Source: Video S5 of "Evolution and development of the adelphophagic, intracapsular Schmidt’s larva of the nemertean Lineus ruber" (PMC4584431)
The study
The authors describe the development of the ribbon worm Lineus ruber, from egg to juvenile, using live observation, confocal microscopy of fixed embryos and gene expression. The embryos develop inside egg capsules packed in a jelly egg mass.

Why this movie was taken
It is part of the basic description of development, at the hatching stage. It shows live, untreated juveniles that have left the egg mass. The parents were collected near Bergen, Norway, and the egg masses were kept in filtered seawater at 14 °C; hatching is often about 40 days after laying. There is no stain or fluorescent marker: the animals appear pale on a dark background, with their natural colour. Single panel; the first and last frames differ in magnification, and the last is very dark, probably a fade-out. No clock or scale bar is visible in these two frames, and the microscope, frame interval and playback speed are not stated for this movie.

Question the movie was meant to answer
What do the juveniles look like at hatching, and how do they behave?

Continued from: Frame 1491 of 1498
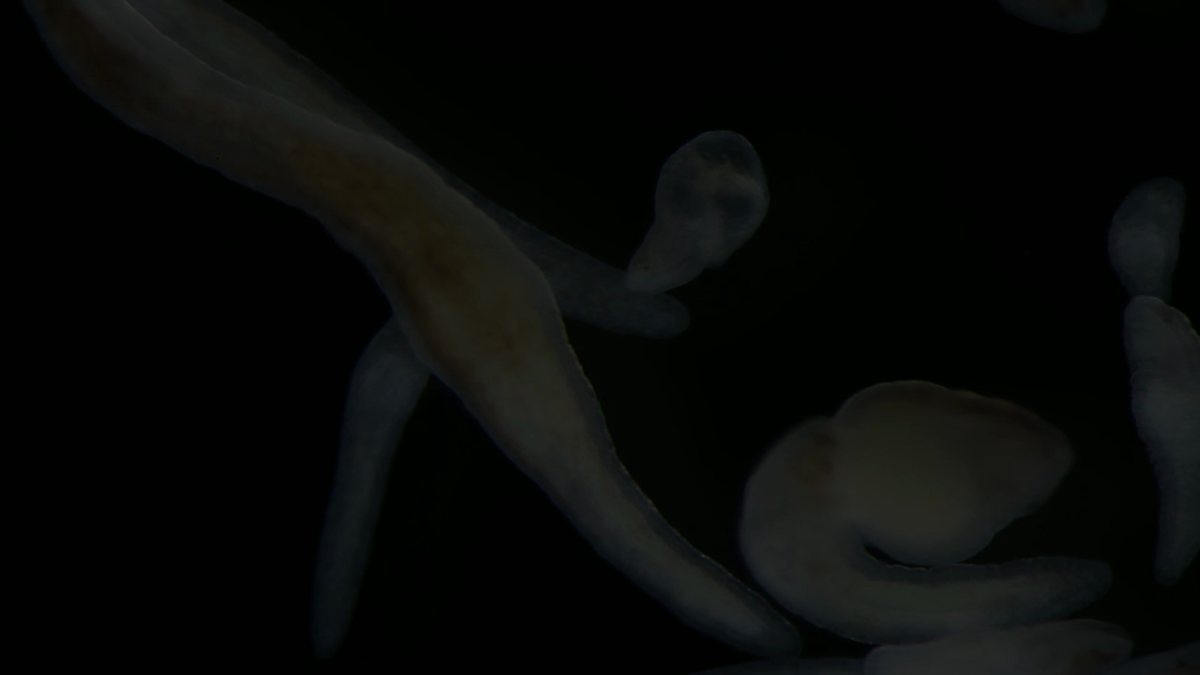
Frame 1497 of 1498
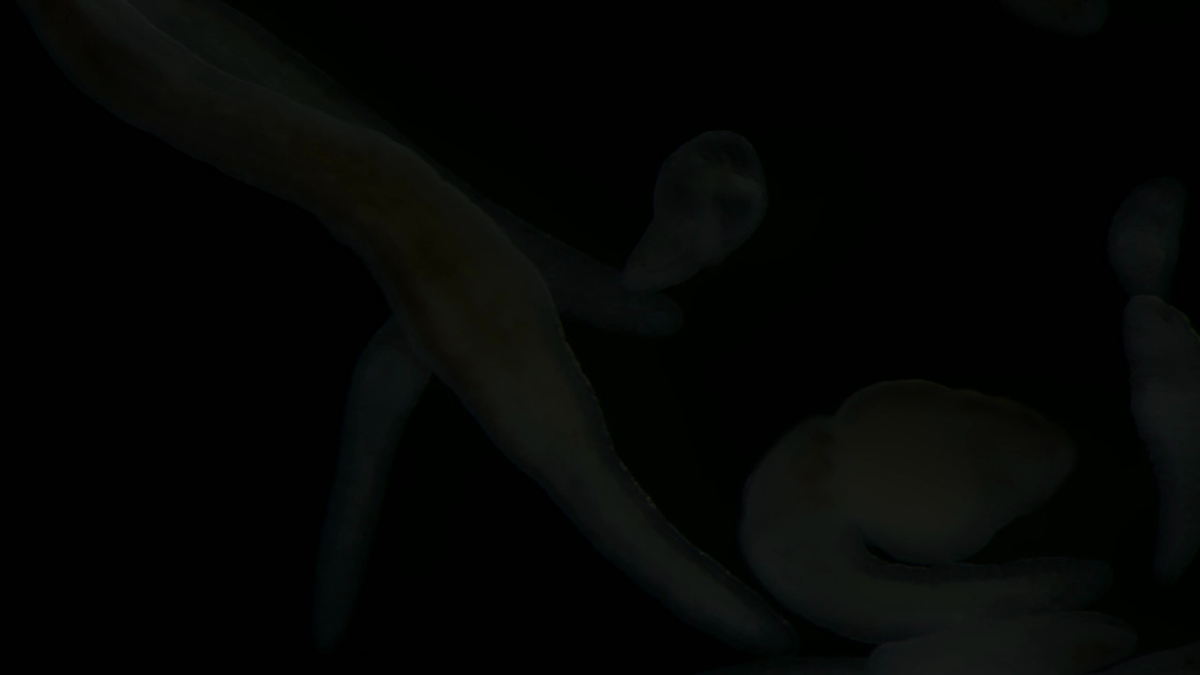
The juveniles are still gliding in the last frames, so locomotion does not stop before the movie ends. The slender worm's tail tip draws forward by a small fraction of a body width, in the same direction across both steps, and the narrow-necked worm's tail creeps toward the large worm's flank. The worm beyond the curved juvenile also slides slightly, its reddish pigment leading. None of them visibly shortens or thickens, which fits continued ciliary thrust, though the displacements are too small to exclude slight contraction.

The pear-shaped juvenile keeps its spotted tip against the slender worm's moving tail without recoil. That tip shifts by less than the tail does, so any dragging is weak. The large worm's tail barely moves, and the curved and broad juveniles hold their postures. Hatchlings thus remain unequally active; the fading light reveals nothing about their condition.

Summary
Newly hatched *Lineus ruber* juveniles move with two systems: probable ciliary thrust for steady gliding, and body-wall muscle for shape and direction. Neither cilia nor muscle is resolved, so both are inferred. From frame 51 the juveniles have a distinct head with reddish spots, probably eyespots, and usually an opaque trunk that probably holds gut. By frame 234 they glide headfirst, with the tail following the head's path and no squeezing wave. A large pigmented worm rolls about its long axis by frame 459 and untwists from head to tail by 516, which places its brown pigment mainly dorsally. One touched worm shortens at 405–459. Another backs away at 627–756, then jerks its head back by 867, without visible touch. A slender worm flicks its head away from a sibling near 712. Later contacts (915, 1338, 1482) bring no recoil. The pear-shaped worm draws out a tail stalk by 1017 and reabsorbs it by 1131. Gliding continues at about one pixel per frame into the fade-out at 1497. The film joins four clips by cross-fades; the second and third probably show the same animals, so they are not independent groups.

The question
The movie answers the question partly. It shows clearly that hatchlings are worm-shaped juveniles with a pigmented head and probable eyespots (51, 516), varying from stubby and pale to long and brown. It also shows that they glide headfirst, steer, roll, shorten and extend (234–516, 1338–1482), while some barely travel (1482–1497). Contact has no fixed outcome (405, 756, 915). Feeding and proboscis use were not seen. Cilia are not resolved, and internal tissue shows only in one translucent animal, where it cannot be identified. Without a clock or scale, speed and size cannot be measured in real units. Hatching itself is not shown, so the animals' age since leaving the egg mass cannot be checked.

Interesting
1. Juveniles within one clip differ greatly in length and pigment (51, 516). Unequal sibling feeding or different ages could explain this. I am confident of the variation, since magnification is shared, but not its cause. Rearing single capsules with counted sibling embryos, then measuring each hatchling relaxed, would test it.

2. Touch is followed by shortening, retreat or a head flick in some worms (405, 756) but by nothing in others (915, 1482). Sensitivity may depend on body region or state, or the retreats may be spontaneous. My confidence is low, with so few encounters. Calibrated touches to head, trunk and tail, with untouched controls, would separate these.

3. One small juvenile is dense at its reddish-spotted end but translucent at the other, where pale strands and a looped cord are visible and the cord shifts as the body shortens and extends (1155–1482). The cord could be a folded, poorly filled gut or a coiled proboscis, and the clear space could be fluid or abnormal swelling. I am fairly sure of the translucency and the movement, and unsure of the tissue. Following such individuals, then staining muscle and nuclei for confocal imaging, would show which.

